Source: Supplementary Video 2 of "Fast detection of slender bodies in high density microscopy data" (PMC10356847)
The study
The authors build a neural network that takes short video clips and outputs the centerline of each slender body, then links these from frame to frame into tracks. It is trained only on simulated swimming worms and applied to real videos of swimming Caenorhabditis elegans at a wide range of densities.

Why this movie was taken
It shows the tracking output on one square region of a real, crowded recording. It is a single panel: worms appear as dark, thin bodies on a light grey background, filmed in wide field with roughly uniform illumination and no fluorescent marker. Coloured lines drawn along worms are computed centerlines; the colours, and faint small numbers nearby, presumably label track identities, with colours reused between worms. Strain and treatment are not given. No clock or scale bar is shown, and the frame interval is not stated for this movie. A worm is about 50 µm (about 2 original pixels) wide; the file shown is 788 x 788 pixels.

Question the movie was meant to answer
How do individual worms move in a crowded region, and how do the computed centerlines and identities behave over time, including where worms touch or overlap?

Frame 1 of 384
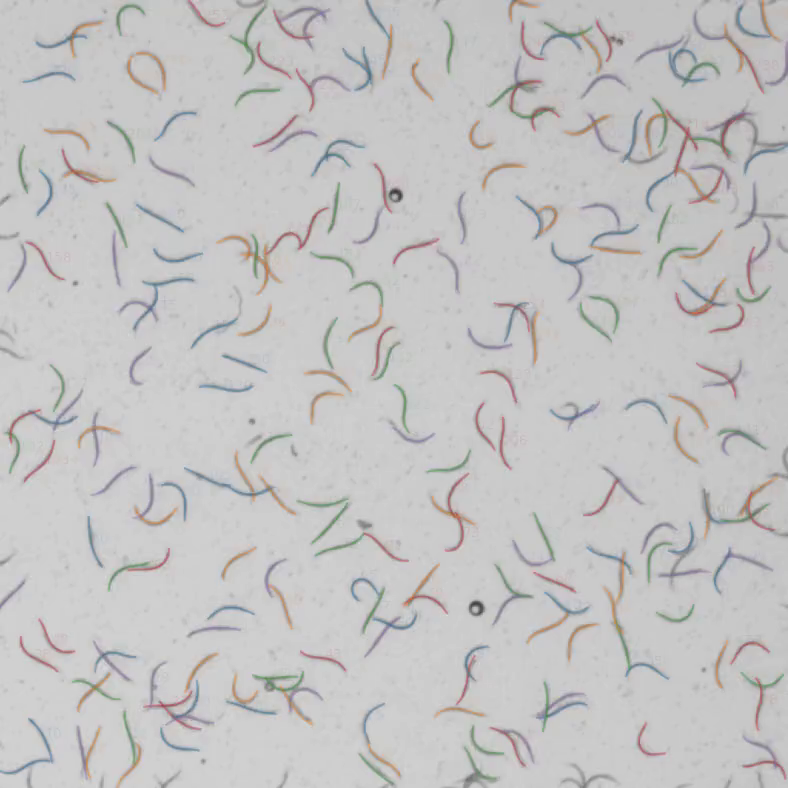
Each thin body is a whole *C. elegans* suspended in liquid, swimming by passing dorsoventral bends along its length. From other work, body-wall muscle runs in dorsal and ventral bands; cholinergic motor neurons contract one side while GABAergic neurons relax the other. Stretch feedback helps carry the bend along the body, and the pressurised, elastic cuticle lets muscle bend the worm rather than shorten it. In water, adults typically beat about twice a second, with a wavelength longer than the body, so the usual posture is a C rather than the tighter S of crawling.

This worm population fits that picture: most animals are open arcs, with some nearly straight and some shallow S shapes, as expected if each is caught at a different phase of its own beat. A few are strongly curled, including one near-closed ring toward the upper left that may be a deep turn. The worms are unevenly spread, and in the crowded upper right several bodies cross or touch. There, the computed centerlines must decide which segments belong to which animal; some worms, mainly at the borders, carry none. One frame cannot show beating, direction or head versus tail; the coming frames test whether postures and identities stay continuous through contacts.

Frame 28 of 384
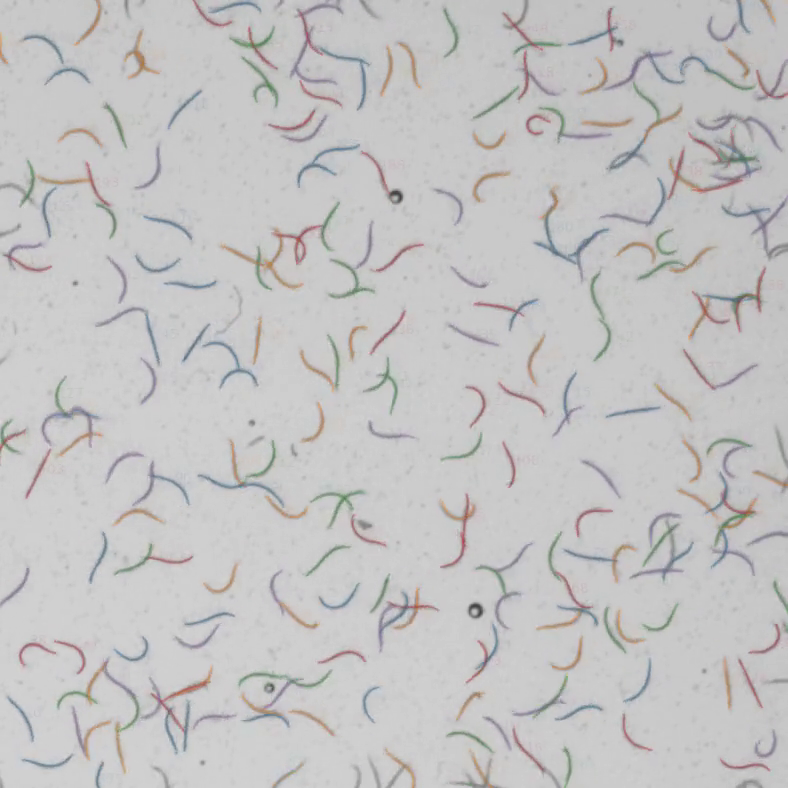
The worms are beating while creeping forward: bending switches sides over a few frames, while most bodies advance only about a third of a body length in this interval. One isolated worm near the sparse edge of the upper-right crowd goes from an arch to the opposite U and back to an arch, as expected if dorsal and ventral muscle take turns contracting. Neighbours are at different phases, so nothing here suggests a shared rhythm. A gain of only about a tenth of a body length per beat, despite large bends, fits swimming at low Reynolds number, where body drag along versus across the axis differs only about twofold.

An almond-shaped loop right of centre opens into two worms that cross, then slide apart nearly end to end, each keeping its own centerline. The upper-left ring I read as a possible deep turn may likewise be two worms. In the upper-right crowd, bodies stay overlapped and centerlines pile up, so identities there cannot be confirmed by eye.

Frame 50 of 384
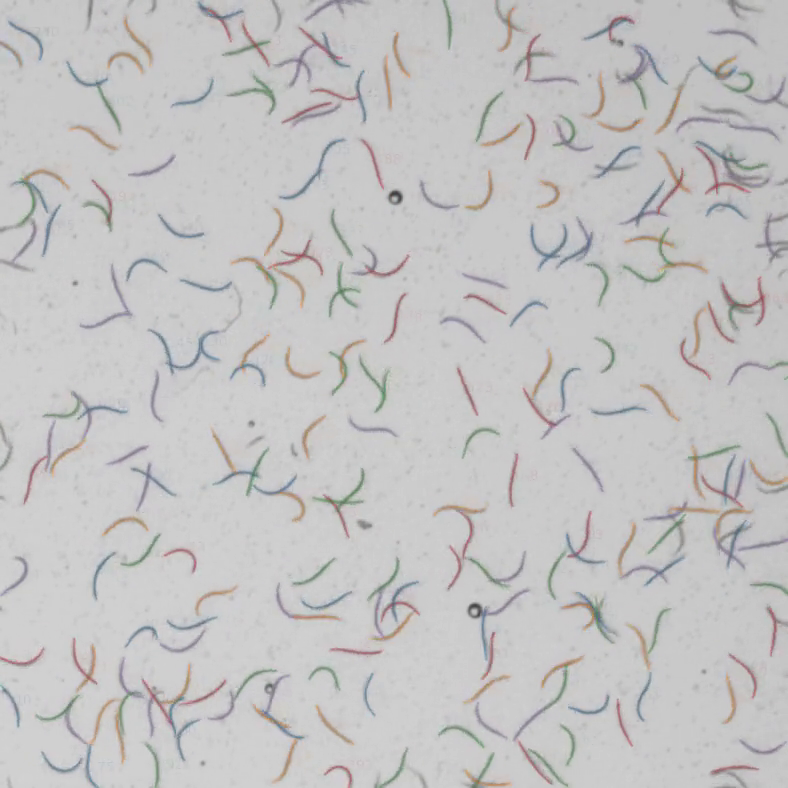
The worms keep beating without moving far, and contacts form and dissolve as neighbouring swimmers shift and sweep through their strokes. On the left edge of the upper-right crowd, a tightly hooked worm straightens within about seven frames, so this was a brief deep bend, not a lasting coil. Near the centre right, another worm's bend switches sides in four frames or fewer, probably as dorsal and ventral muscle trade contraction.

Two worms right of centre that lay nearly end to end draw apart, as does a tip-to-tip pair nearer the right edge. Their centerlines stay continuous, as expected when only tips touch. The upper-left ring resolves into two arcs with separate centerlines, which supports two worms over the single deep turn I first proposed.

In the densest knots bodies remain overlapped, and a new fan of centerlines appears at lower right. I cannot match each line there to a body, so identity swaps or duplicate lines remain possible.

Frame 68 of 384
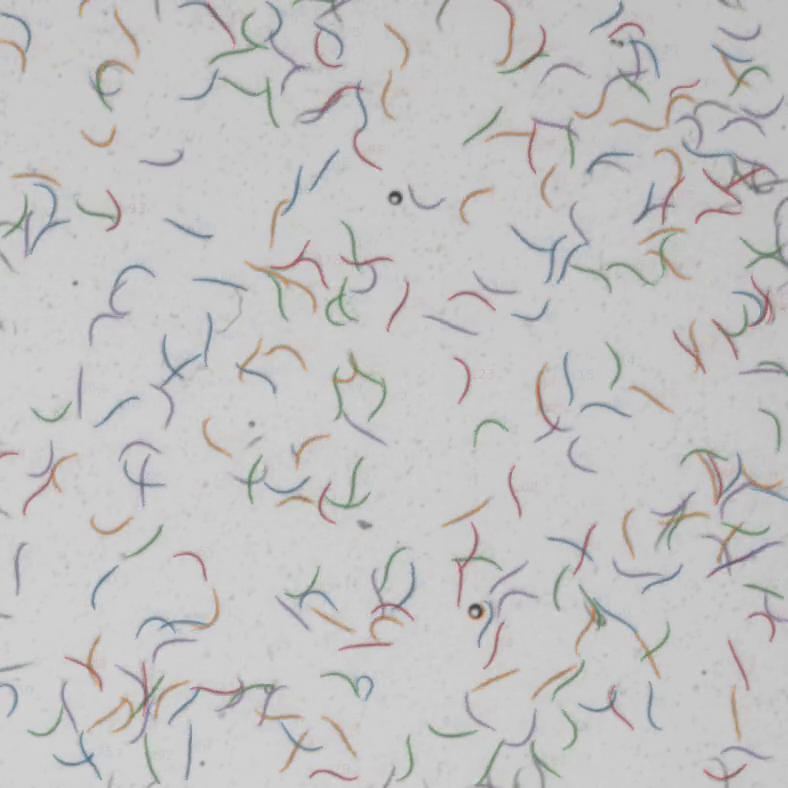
The worms keep up a regular beat, and this interval allows a rough estimate of its period. Below track 123's worm, one lone worm arches at 50, 59 and 68 and bows fully to the other side at about 55 and 63 to 64, so about 9 frames per cycle. If these animals beat about twice a second, filming would be at roughly 18 frames per second, but that is a guess. Track 123 keeps its label beside the same worm as its bend changes sides, so identity survives free swimming here.

At lower centre, a worm goes from a shallow arc at 62 to a small closed loop by 66 to 68. This is a real single-body loop, unlike the upper-left ring, but a neighbour's tip touches it as it closes, so contact could contribute as well as its own deep bend; I cannot yet see whether it changes heading.

In the upper centre, one apparent long S separates into two worms with their own centerlines. The lower-right fan thins but keeps an unresolved dark knot.

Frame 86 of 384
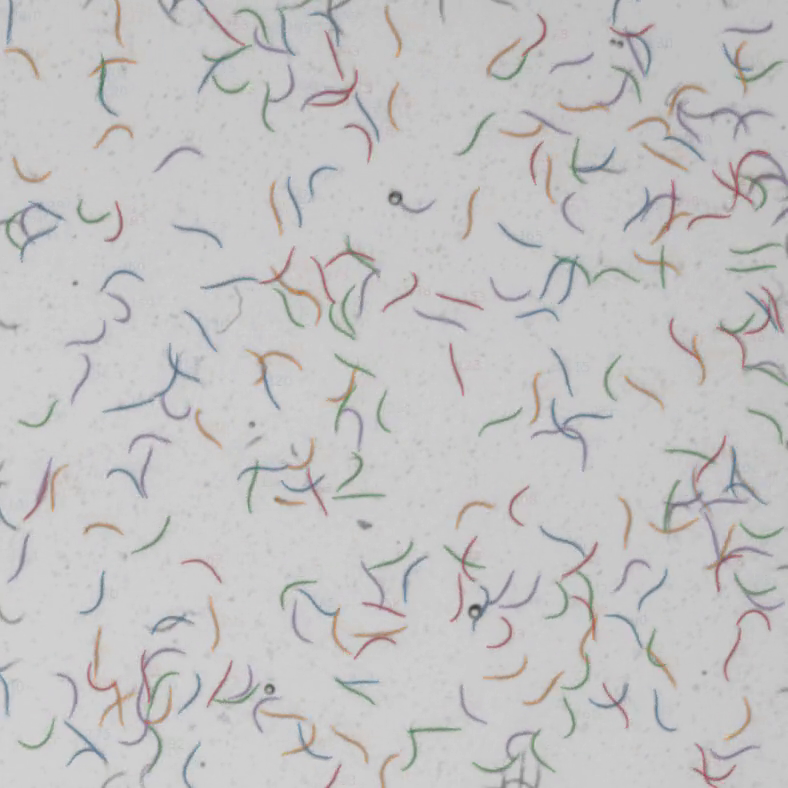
The worms are still swimming with alternating bends, but single cycles can be stretched. The lone worm below track 123's keeps repeating about every 8 to 9 frames. Track 123's worm bows to the same side at 69 and 82, about 13 frames apart, because its opposite bend lasts from about 72 to 78. A lone worm on the crowd's left side arches at 71 and again at 84, lying almost straight from about 79 to 82. Probably one muscle side, or the switch between sides, is held longer in some strokes, while most cycles stay near 9 frames.

The small loop at lower centre opens by 72, curls again around 80 to 84, then is nearly straight at 86, with the same neighbour crossing or touching it. Repeated curling fits unusually deep strokes, perhaps encouraged by contact, better than a single reorienting turn.

At the right edge, two crossing worms form a brief ring, then lie side by side with separate centerlines; steric contact or flow may align them, but chance would suffice. Within the crowd, a visible body overlapping a tracked neighbour lacks a centerline for several frames, so overlap can hide an animal from the tracker.

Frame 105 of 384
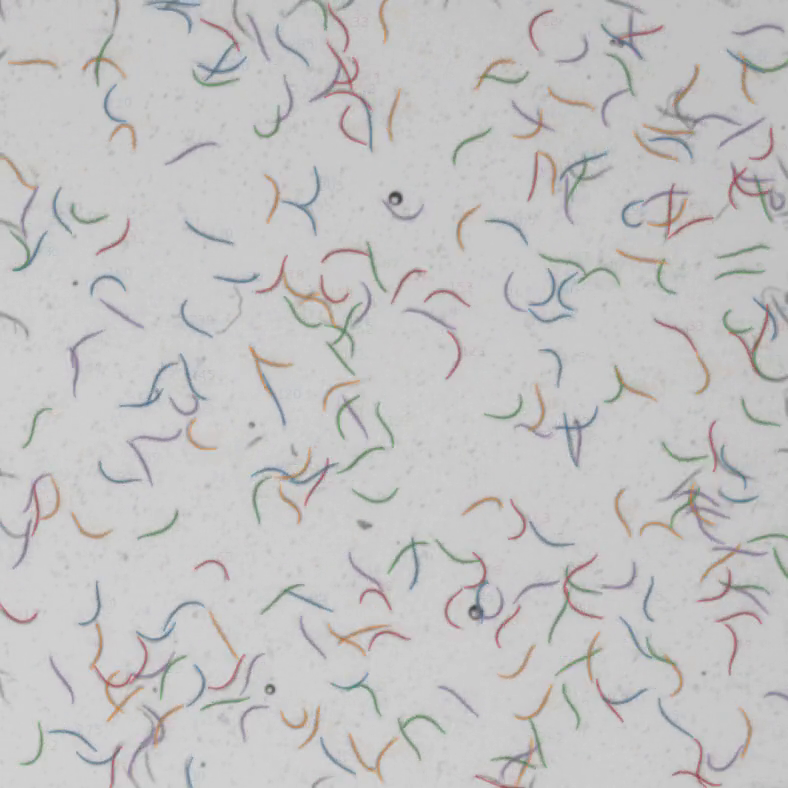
The worms keep up a steady beat, and several lone swimmers at lower left now give a clearer period. One arches, flips to a U within about three frames, and is arched again at 95 and 105; a second curls into a tight C at 92 and 102 and is nearly straight at 95 and 105. Both imply 9 to 10 frames per cycle. That second worm bends much deeper to one side, perhaps from a dorsoventral bias in muscle drive, which its path would reveal if it curves.

Two overlapped worms nearby slide apart almost end to end, each keeping a centerline. At the bottom edge, a knot that lacked centerlines regains several, while coiled bodies in the upper-right crowd lose theirs, so tracking gaps follow overlap. A faint loop at centre left never beats and stays untracked, probably a fibre or shed cuticle.

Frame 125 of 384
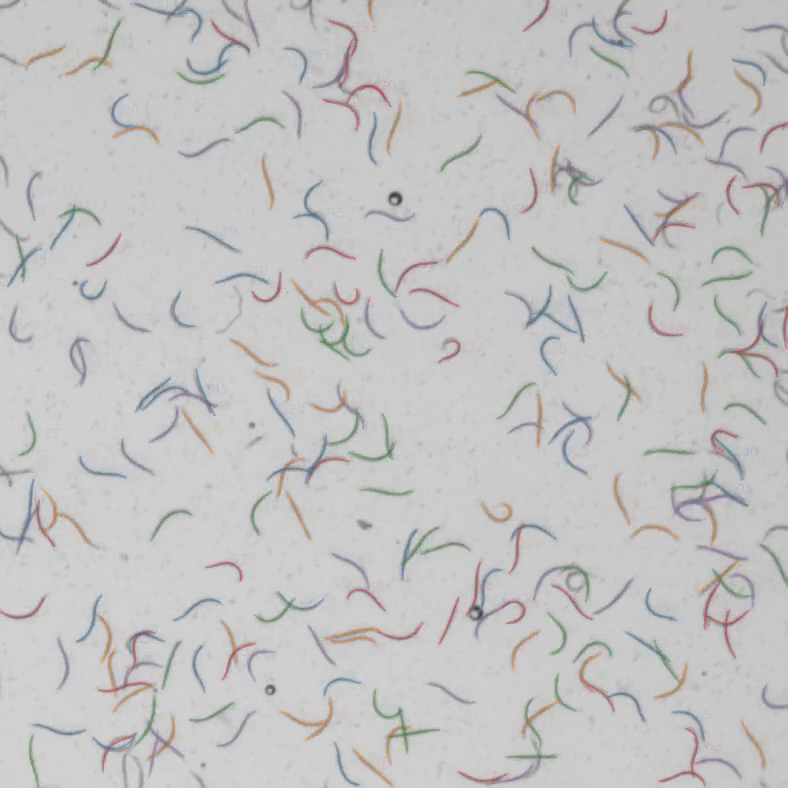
Some worms now leave their regular alternation for unusually deep bends, while others keep beating. Track 123's worm bows one way, flips over a few frames, returns by 118, then stays hooked on that side and curls tighter through 125. Because its neighbours keep switching sides, this probably reflects its own circuit holding one muscle side active, as in a reorienting turn, rather than a shared flow. A second isolated worm below and to its right goes from an arch to a tight hook over about ten frames. In the lower-right crowd, a worm curls into a nearly closed ring by 123 to 125. Whether any of them leaves on a new heading is still open.

A lone worm nearby shows U bends at 105, 114 and 122 with arches at 109 and 118, fitting roughly 8 to 9 frames per cycle.

Track 123 keeps its label through the tight hook. The ringed worm, which overlaps a neighbour, loses its centerline at 120 to 122, has one at 123 to 124 and lacks it again at 125, so the tracker flickers where a coil and an overlap coincide. In the knot at lower right the centerlines rearrange without matching separable bodies.

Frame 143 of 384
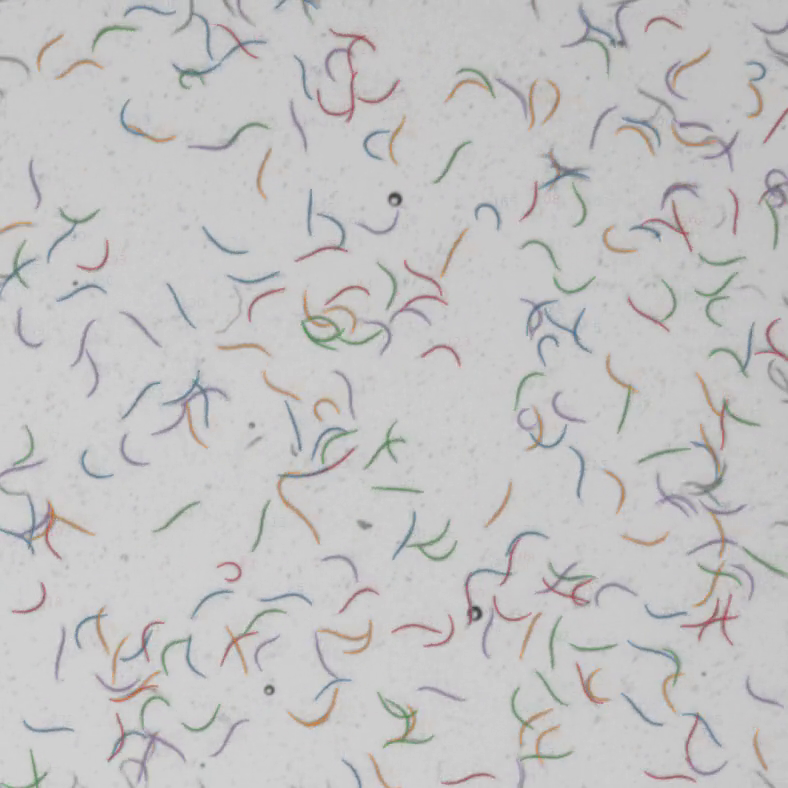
Two of the deep bends end with the body pointing a new way, so they look like reorienting turns. Track 123's worm tightens into a loop at 126 to 128, opens by 131 and lies about 45 to 55° away from the line it had been swimming along. The isolated worm below it closes a ring at 127, opens by 133 and is turned by a similar amount, then starts to creep along its new axis. Each held one bend for ten frames or more, about twice an ordinary half-stroke, while neighbours kept alternating; probably the motor circuit prolonged drive to one muscle side. On agar, coiled omega and delta turns produce large reorientations (PMC5030097), and these may be a swimming counterpart.

The neighbours keep their own beats. Left of the upper-right crowd, one worm is a U at 131 and 140 and an arch at 134 to 135 and 143, about 9 frames per cycle, and worms close by are at other phases, which argues against shared flow setting the beat.

In the star-shaped knot above them, bodies stay overlapped throughout, perhaps entangled, yet centerlines return to some; their identities remain uncertain.

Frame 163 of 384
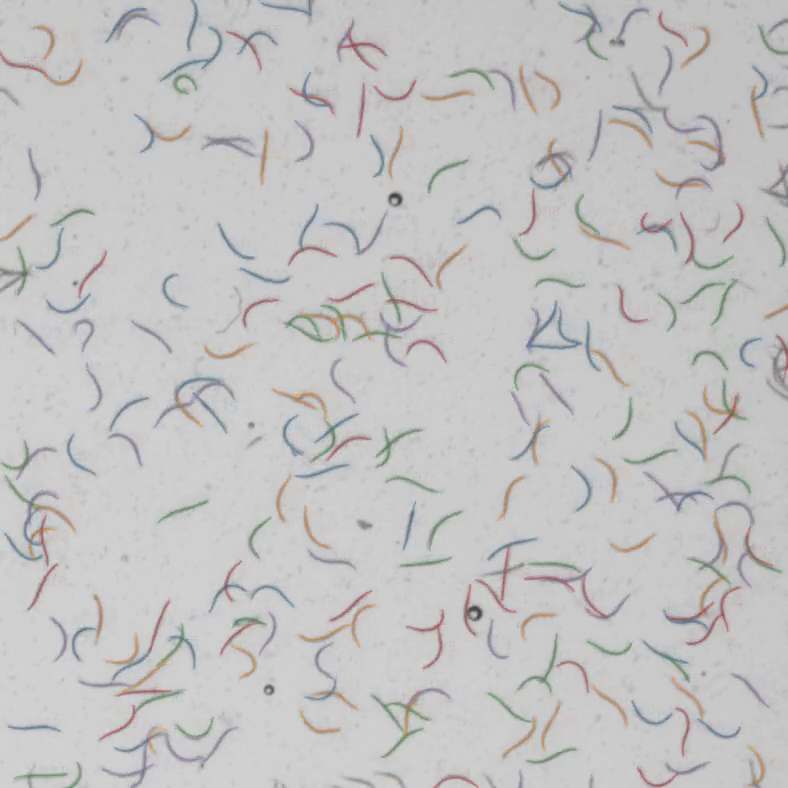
The worms keep beating nearly in place, and one tangle comes apart as its members bend. Right of the lower bead, several bodies overlap at 143; one curls into a small ring at 150, the bodies form a dark star at 153, and by 156 they spread into elongated, nearly parallel worms with distinct centerlines. Independent strokes probably worked the bodies loose, so overlap need not mean lasting entanglement, though I cannot verify identities through the star. The star-shaped knot higher up stays overlapped.

A worm above the tangle hooks at 143, 153 and 163 and is straighter between, supporting about 10 frames per cycle.

Between these, two side-by-side worms bend the same way at 143, 146, 160 and 163, but differ at 150 and 156. In other work, close contact can synchronise *C. elegans* gaits; here the intermittent match fits similar rates drifting in phase, or weak coupling.

A pair touching tip to tip separates by 160, with both centerlines continuous.

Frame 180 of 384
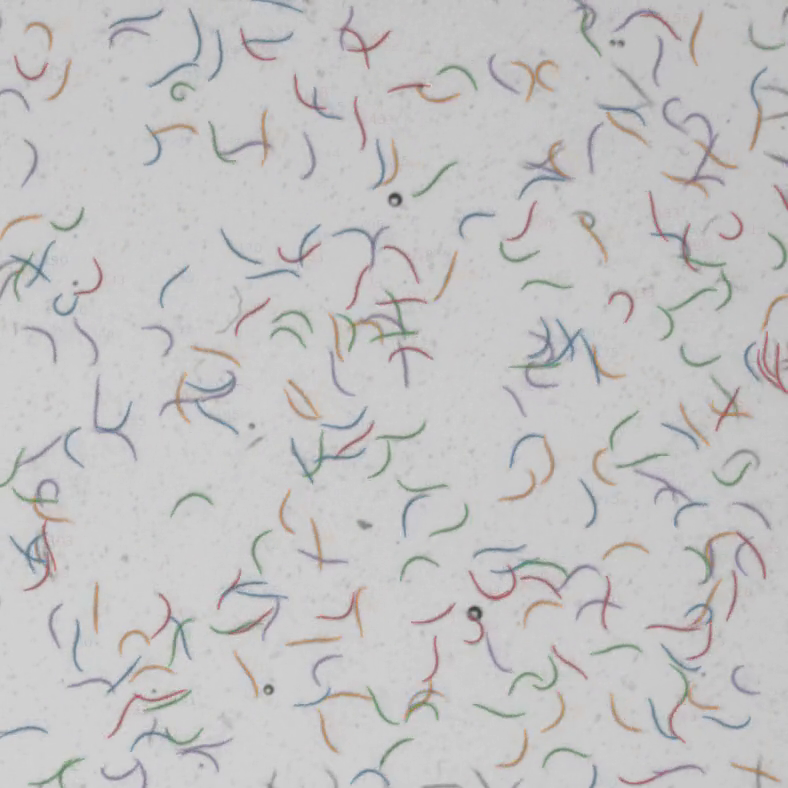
The worms keep beating as they creep forward, and local contacts are gained as well as lost. Below and right of the upper bead, a worm just under a dense knot, still separate as an arch at 163, touches it by 166 and straightens across its underside by 177; another has drawn up beneath it by 180. Probably their slow net swimming brought them within stroke reach, though attraction cannot be excluded. In this knot some bodies lack centerlines at 177 and regain lines by 180, so the gap followed overlap rather than loss of animals.

The knot higher up forms a ring at 163, a star by 166 and a ring again at 177: several arced bodies keep bending inside it, so they are entangled or merely stacked in depth, not immobilised.

Two lone swimmers nearby repeat their postures after about 11 frames, within the earlier range. A small worm at upper left is tightly curled at 163, opens by 166 to 171 and curls again to a near-ring by 178 to 180. It is therefore repeating deep bends rather than holding one coil.

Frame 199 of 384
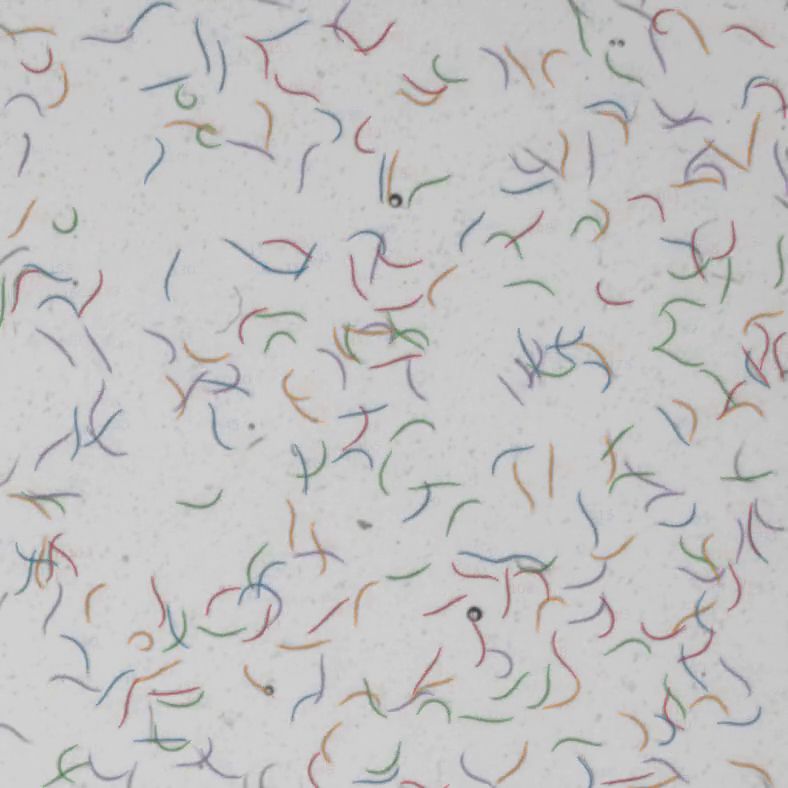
The worms keep alternating their bends as they creep forward, but a stroke can stall. The isolated worm of track 115, between the dense knot and the lower-right crowd, is bowed one way at 180 and the other at 184, straightens at 186, then bends back to the same side at 188 to 189 before crossing over at 192 to 193 and reversing again at 196 to 197. The stalled reversal stretched that cycle to about 12 frames. Probably the switch between dorsal and ventral muscle failed once and was then made good.

The worm beside the lower bead is moving away from it: it hooks, straightens and hooks again while its trailing end stays near the bead, but its body shifts at close to an ordinary swimming pace, so nothing shows that it is caught.

In the dense knot, bodies bunch at about 190 to 193 with few centerlines, then lines return by 196 to 199; the animals keep bending within it. Just above the lower bead, two worms come to lie nearly end to end, resembling one long wave but keeping separate centerlines. The small upper-left worm opens at 188 to 192 and is curled again at 196 to 199, again to the same side, so its deep bends are one-sided and repeated.

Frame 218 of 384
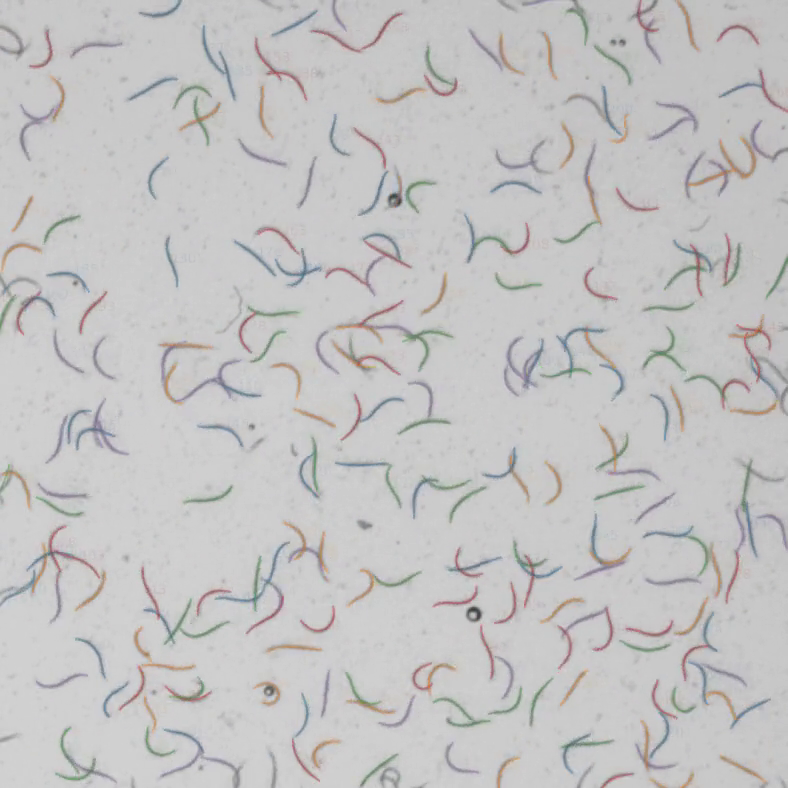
Well-resolved swimmers here beat at about 9 to 10 frames per cycle. To the right of the dense knot, a lone worm is hooked at 199, 208 to 209 and 218 and bends the other way at 202 to 204 and again at 213 to 215, so both strokes of each cycle are seen.

Below and to its right, two close neighbours repeat their joint posture: nearly parallel at 199 to 200, 209 and 218, and bowed around each other at 205 to 206 and 215. Their rates must be almost equal over two cycles. On the knot's left side, several bodies nest as arcs facing one way at 209, bow the other way by 215 and return by 218. Contact or shared flow could be coupling these gaits, as in other work, but similar intrinsic rates would suffice over so short a time.

The small upper-left worm, curled at 199, opens by 206 and then bends to both sides, so its run of one-sided curls has ended. Another worm wraps around the small lower-left bead as it creeps across it.

